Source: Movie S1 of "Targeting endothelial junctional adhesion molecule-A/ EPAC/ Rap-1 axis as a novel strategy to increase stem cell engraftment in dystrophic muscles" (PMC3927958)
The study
The authors work on mesoangioblasts (MABs), vessel-associated stem cells delivered through the bloodstream as a therapy for muscular dystrophy. They ask how JAM-A, a protein of endothelial cell-to-cell junctions, bears on the passage of MABs across the vessel wall, using mice and cultured cells.

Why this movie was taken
It follows MABs live on endothelial monolayers grown on a collagen gel. Endothelial cells from mouse lung express Td-Tomato (red); adult mouse MABs (C57-GFP) are green. Left: wild-type endothelium (JAM-A-WT). Right: endothelium lacking JAM-A (JAM-A-null). The upper panels appear to be views from above and the lower panels side views (projection along the y axis); the yellow lines probably mark the strip shown from the side. Confocal stacks, 1.5 µm steps over 54 µm in depth. The printed clock runs from 00 to 380, in minutes according to the matching figure legend; 0 is when MABs were added. The paper states one stack every 7 min, but 39 frames over 380 min suggests about 10 min. No scale bar.

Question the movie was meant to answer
How do the MABs behave over time, in shape and in position relative to the endothelial layer, on each type of endothelium?

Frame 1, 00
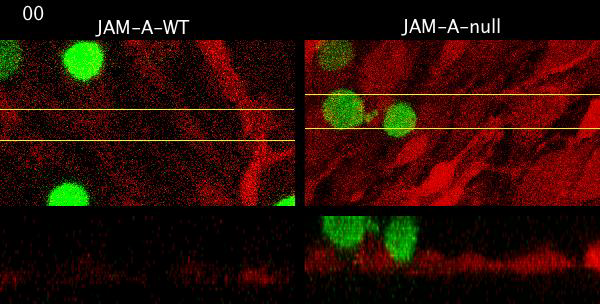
The endothelium here stands in for a vessel wall: lung endothelial cells expressing Td-Tomato form a sheet on collagen, which plays the tissue beneath. Neighbouring endothelial cells are normally held together by adherens and tight junctions. JAM-A molecules bind one another across the cell border, but weakly: they are thought to gather signalling proteins at the junction more than to glue cells together (PMC12307491). A mesoangioblast leaving the blood must attach, spread and probe the surface, then squeeze between or through endothelial cells into the matrix, driven by its actin cytoskeleton. The experiment asks whether removing endothelial JAM-A changes those steps. The outcome is not obvious: JAM-A supports junction function, yet lowering it in endothelium reduced monocyte entry in one arterial setting (PMC12307491).

At time zero the GFP-expressing mesoangioblasts are still nearly spherical on both sheets, as expected of cells just settled from suspension with little adhesive spreading. In the JAM-A-null strip two lie on the apical side: one reaches its lower edge into the Td-Tomato layer, the other sits higher. That suggests close contact, not crossing, since axial blur can merge the signals. Small GFP-positive material between them, well above the sheet, may be an early protrusion or a fragment. A third, dimmer cell lies outside the strip. The wild-type strip contains no mesoangioblast, so their height there is unknown. The wild-type sheet's weaker Td-Tomato may reflect expression or imaging, and is not evidence of gaps.

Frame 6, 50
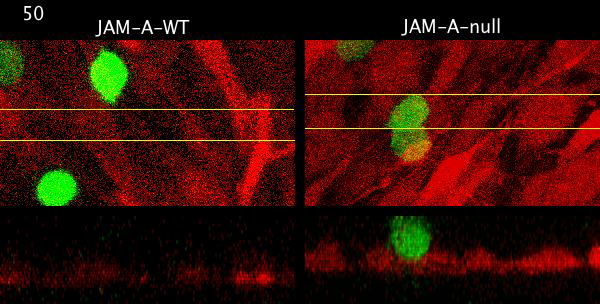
The mesoangioblasts are going from passive settling to adhesion and probing, and no crossing is visible yet. On the JAM-A-null sheet, the GFP-positive material between the two cells becomes a bridge by 10 min, which supports a protrusion over a fragment, and the cells overlap by 20–30 min. At 10 min one cell still hangs above the sheet beside its lower partner, and between 20 and 40 min the fainter body appears on successive sides of the brighter one. It is therefore probably held by its partner more than by the endothelium, and rolls or drifts around it; pulling on the contact by actomyosin could contribute.

From 40 min they form a two-lobed pair, with individual identities uncertain after the overlap. The mixed GFP and Td-Tomato at the outer end of one lobe falls exactly where it projects over a small, strongly labelled endothelial cell, so simple overlap in depth is enough to explain it. The part inside the strip is still rounded and mainly apical.

On wild-type endothelium, one mesoangioblast shifts by about two thirds of its diameter and grows pointed tips, probably actin-driven probing of the surface, so shape change does not require JAM-A loss. Its neighbour stays round. With none in the wild-type strip, their depth remains unknown.

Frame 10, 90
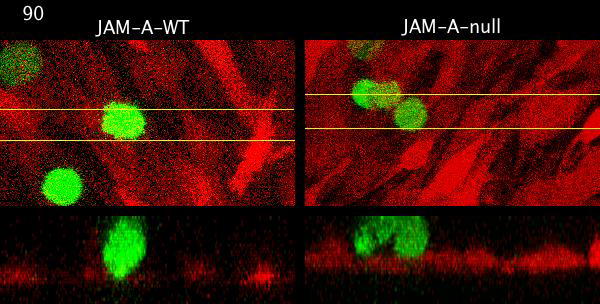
The mesoangioblasts are still searching and making or losing contacts on the apical side, and neither sheet shows a completed crossing. On wild-type endothelium, the pointed mesoangioblast draws in its tips and moves a little over one cell diameter in 40 min, while its neighbour and the endothelial cells barely shift. This favours active crawling over drift, probably through cycles of actin protrusion, adhesion and retraction. It enters the strip from 80 min, giving the first view of depth here: its body stands above the sheet and its tapered base reaches the Td-Tomato level, suggesting adhesion or probing.

On the JAM-A-null sheet, the mixed-signal lobe turns ragged at 60 min and is gone by 70, so that cell most likely detached after a weak hold. A two-lobed body appears on the other side of the remaining cell by 80 min, either newly settled or returning. Its whole outline is only slightly larger than the remaining cell's, so it could be one lobed cell as well as two small ones. By 90 min it joins the remaining cell, forming an arch above the endothelium, so these cells adhere to each other as well as to the sheet.

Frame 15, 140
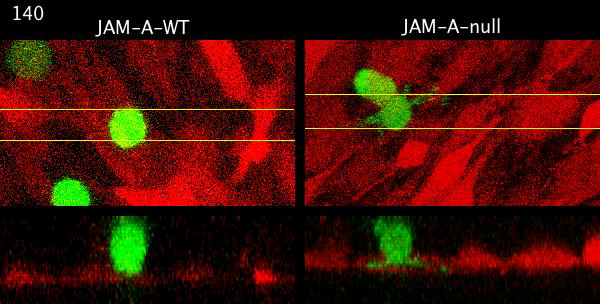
On the JAM-A-null sheet, a mesoangioblast is making the first convincing attempt to invade the endothelium. Its base reaches into the Td-Tomato layer by 100–110 min. From 120 min thin GFP-positive processes radiate from it, and by 140 min they spread sideways along the lower edge of that layer while the rounded body remains apical. Actin-driven protrusions have probably found a way between endothelial cells and are gripping the basal side or collagen, an anchor through which actomyosin could later pull the body. The entry site was about a quarter dimmer in Td-Tomato than the rest of the sheet from the start, so the cell may be using a thin spot or cell border. Processes lying in such a gap could look similar, so the route is unproven and crossing is incomplete. The two lobes beside it draw together into one oval body by 140 min, so this neighbour is probably a single cell.

On wild-type endothelium, the probing mesoangioblast stretches toward the sheet with a ruffled outline at 100 min, then rounds up and stays apical, without comparable basal spreading. Its probing seems not to have become invasion. This contrast fits JAM-A restricting entry, but rests on very few cells.

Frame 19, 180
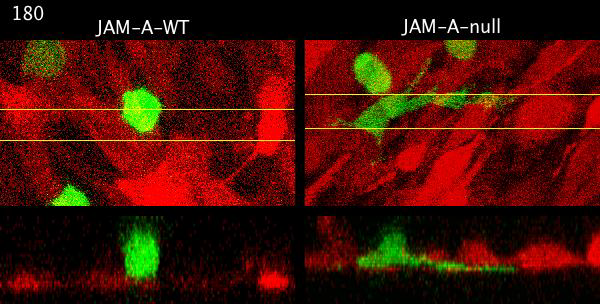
The JAM-A-null endothelium is now letting a mesoangioblast move into the space beneath it. The leading process lengthens steadily, its tip advancing about two rounded-cell diameters in 40 min, and by 170–180 min it runs along the lower edge of the Td-Tomato layer beneath a raised endothelial cell. This strengthens the basal-route reading from 140 min. The apical body shrinks to a low mound as the basal part thickens, so cell content is probably flowing through the opening, with actin extending the front and actomyosin pulling the rear. Crossing is well advanced but incomplete. Its oval neighbour has all but separated by 180 min and stays compact, and another rounded mesoangioblast arrives nearby from 170 min, so JAM-A loss does not make every cell invade at once.

On wild-type endothelium, the mesoangioblast does reach into the barrier for a moment. Its tapered base at 150 min becomes a blunt lobe that enters the Td-Tomato layer at 160 min. By 170 min it has lifted about a third of a diameter and shifted toward the lobe's side, gathering into an angular apical body by 180 min. It can push into the layer, but the foothold does not last or spread.

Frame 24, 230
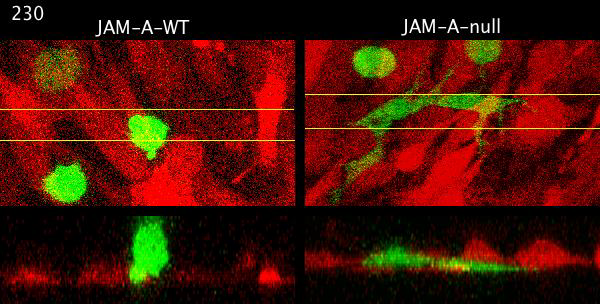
The mesoangioblast invading the JAM-A-null endothelium is now spreading out rather than only pushing forward. Its apical mound sinks almost into the Td-Tomato layer, while its front thickens beneath the raised endothelial cells, so more cell content has probably passed under the sheet. The leading tip gains little ground after 200 min. Instead, a rear process extends and swells at its end, and a new side branch grows from the front from about 210 min. This branching suggests that actin-driven protrusions are gripping collagen or the basal endothelial surface in several directions. The rear still overlaps the layer in depth, so crossing is nearly complete but not proven. Both neighbouring mesoangioblasts stay compact, one round and one oval.

On wild-type endothelium, the mesoangioblast throws out a thin arm along the top of the sheet at 210 min, but withdraws it within 10 min. Its base dips into the Td-Tomato layer as a short foot at 190 and again at 220–230 min, when a blunt tip also appears, yet the body remains tall and apical. The neighbouring mesoangioblast, pointed at 180–190 min, crawls back fully into view. Motility and probing therefore persist; what is missing is a foothold that lasts and spreads.

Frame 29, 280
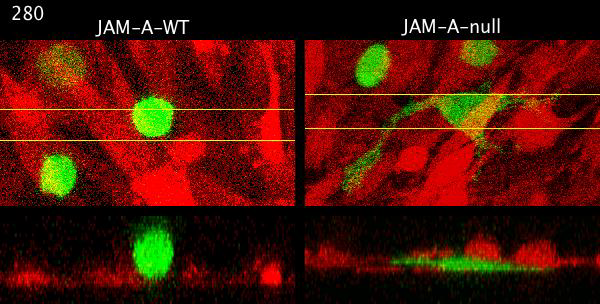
The mesoangioblast on the JAM-A-null side has now brought its main body to the basal side of the endothelium, the strongest evidence yet of crossing. Its remaining apical mound sinks through 250–260 min, and by 270–280 min the cell lies as a thin sheet along the lower edge of the Td-Tomato layer. Seen from above, the former rear body narrows to a tail while the front widens into a triangle. Only about half of that triangle lies under a well-labelled, raised endothelial cell; the other half lies in a patch with little Td-Tomato, so it may sit in an opening or under a very thin endothelial edge. Cell content, probably including the nucleus, has moved forward, with actomyosin squeezing the rear and basal adhesions holding the front. The far tail lies outside the strip, so its depth is unknown. Both neighbours remain compact.

On wild-type endothelium, the mesoangioblast retracts its blunt tip by 240 min, shifts slightly and rounds up, its base only touching the sheet. The second cell turns angular at 250 min, rounds, then is irregular again at 280 min. The first seems to have lost its probing contacts, although compact shape alone cannot show why.

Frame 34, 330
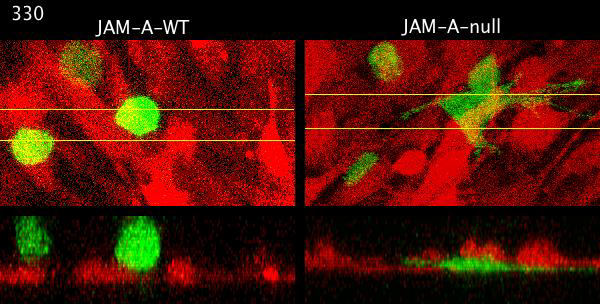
The mesoangioblast beneath the JAM-A-null endothelium is now behaving like a settled, spread cell that is shedding its rear. Its tail thins by 300 min and parts by 310. The near stump stays short, while the far piece remains as a spindle that shortens. Rear adhesions probably held while actomyosin pulled the cell forward, leaving a fragment as migrating fibroblasts can; a hidden tether or a separate cell remains possible. The triangular body stays low, half of it under the raised endothelial cell and half in the Td-Tomato-poor patch, while the front processes extend and branch, consistent with basal anchorage. By 330 min the nearest neighbour changes abruptly from round to pointed and its tip overlaps this cell in the view from above. It may be starting to spread or heading for the same place, but most of it is outside the strip and no apical bulge shows there yet, so its depth is unseen.

On wild-type endothelium, the tall mesoangioblast shifts by about a third of a diameter, briefly angular, with its base still only at the sheet. The second crawls about one cell diameter into the strip's edge, clearly apical. They keep moving, so their failure to enter is not simple immobility.

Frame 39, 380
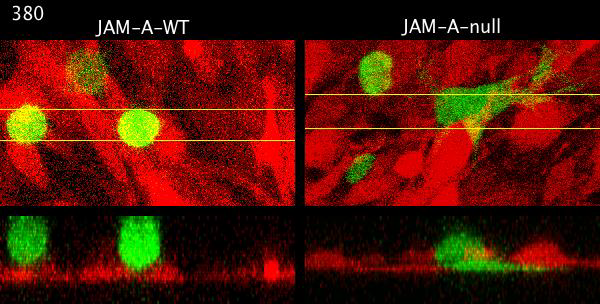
The mesoangioblast beneath the JAM-A-null endothelium keeps its basal foothold while its neighbour arrives at the same spot. From 340 min the two merge in outline, and a GFP-positive dome rises above the thin basal layer, which still runs beneath the raised endothelial cell. By 350–360 min the dome settles over the patch with little Td-Tomato, beside that endothelial cell. GFP in the strip rises by about 40% and the merged outline grows by about one rounded cell, so the dome is probably the neighbour coming in rather than the crossed cell bulging back up, though this is not excluded. Fine processes fan out from the dome's far side at 350 min, some low in the layer, and new ones appear by 380 min. They resemble the fan the first cell made before it entered, so the second may be starting to invade through the same opening. The tail stump and lower foot retract while the front turns and branches, so basal adhesions are being remodelled. The other neighbour's edge, briefly inside the strip, lies well above the sheet.

On wild-type endothelium, the mesoangioblasts shift by a third to half a diameter yet stay tall, rounded and apical. Across 380 min, one cell crosses much or all of the JAM-A-null sheet and none visibly crosses wild type. This fits endothelial JAM-A restricting passage, probably at junctions, but so few cells, and a null-side cell that stayed compact, make it illustrative rather than proof.

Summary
Mesoangioblasts leaving the blood must adhere to endothelium, probe it, and push actin-driven processes through the layer, probably at junctions, before pulling the body after them. All begin rounded at 0 min. On wild-type endothelium, cells crawl and extend tips (10–90 min). One pushes a lobe into the Td-Tomato layer (160 min), throws out a brief arm (210 min) and dips a short foot into the layer (220–230 min), but each foothold is lost within about 10–20 min, and the two in the side view at 380 min stand rounded above the sheet.

On JAM-A-null endothelium, cells first touch and cluster. One reaches into the Td-Tomato layer by 100–110 min, and its processes spread along the lower edge by 140 min. The front lengthens beneath a raised endothelial cell by 180 min while the apical body shrinks. By 270–280 min the cell lies flat at the basal side, probably pulled through by actomyosin, half under that endothelial cell and half in a patch with little Td-Tomato. The tail parts at 310 min, front processes branch, and a neighbour appears to join from above over that patch by 340–360 min.

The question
The movie answers partly. On wild-type endothelium, mesoangioblasts change shape briefly and move sideways, and one enters the layer only with short-lived lobes; the bodies seen in depth remain apical (90, 180, 280, 380 min). On JAM-A-null endothelium, one cell goes from round and apical (0, 90 min) to elongated and entering (140–180 min), then flat along the lower edge of the layer (270–280 min). The dome at 380 min is probably a neighbour, though the same cell bulging back up is possible. This fits JAM-A loss easing passage, mainly by letting a foothold last. However, only one cell clearly invades and another stays compact. Side views cover narrow strips, and the wild-type Td-Tomato signal rises about threefold, so early depth there is harder to judge. Axial blur and the poorly labelled patch leave complete crossing and the junctional route unproven.

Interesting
1. The invading cell's tail parts at 310 min, and the spindle left behind loses about a fifth of its area by 380 min. Strong rear adhesion may tear off a fragment, costing the cell material. Moderately sure; a hidden tether or separate cell is possible. Test with membrane and nuclear labels, and by inhibiting myosin or integrins.

2. A neighbour turns pointed at 330 min, merges with the crossed cell over the Td-Tomato-poor patch, and sends out fine processes at 350–380 min. The first cell may leave an opening or cue that eases later entry; neutrophils do follow one another through the same endothelial exit site (PMC8437435). Low confidence, from one event. Test with differently coloured mesoangioblasts, labelled VE-cadherin, and entry positions compared with chance.

3. Wild-type-side cells keep crawling and even dip into the layer while their protrusions fail to last, and one null-side cell stays compact. Entry may depend on stabilising a foothold, with local junction state or cell state deciding who succeeds; the site used on the null sheet was already dim in Td-Tomato. JAM-A binds itself only weakly and acts largely through junction signalling (PMC12307491), so its loss may change how junctions respond rather than simply unglue them. The behaviour is clear, the cause uncertain. Test by tracking many cells with reporters for actin, adhesions and junctions, and by restoring JAM-A in a mosaic endothelium.

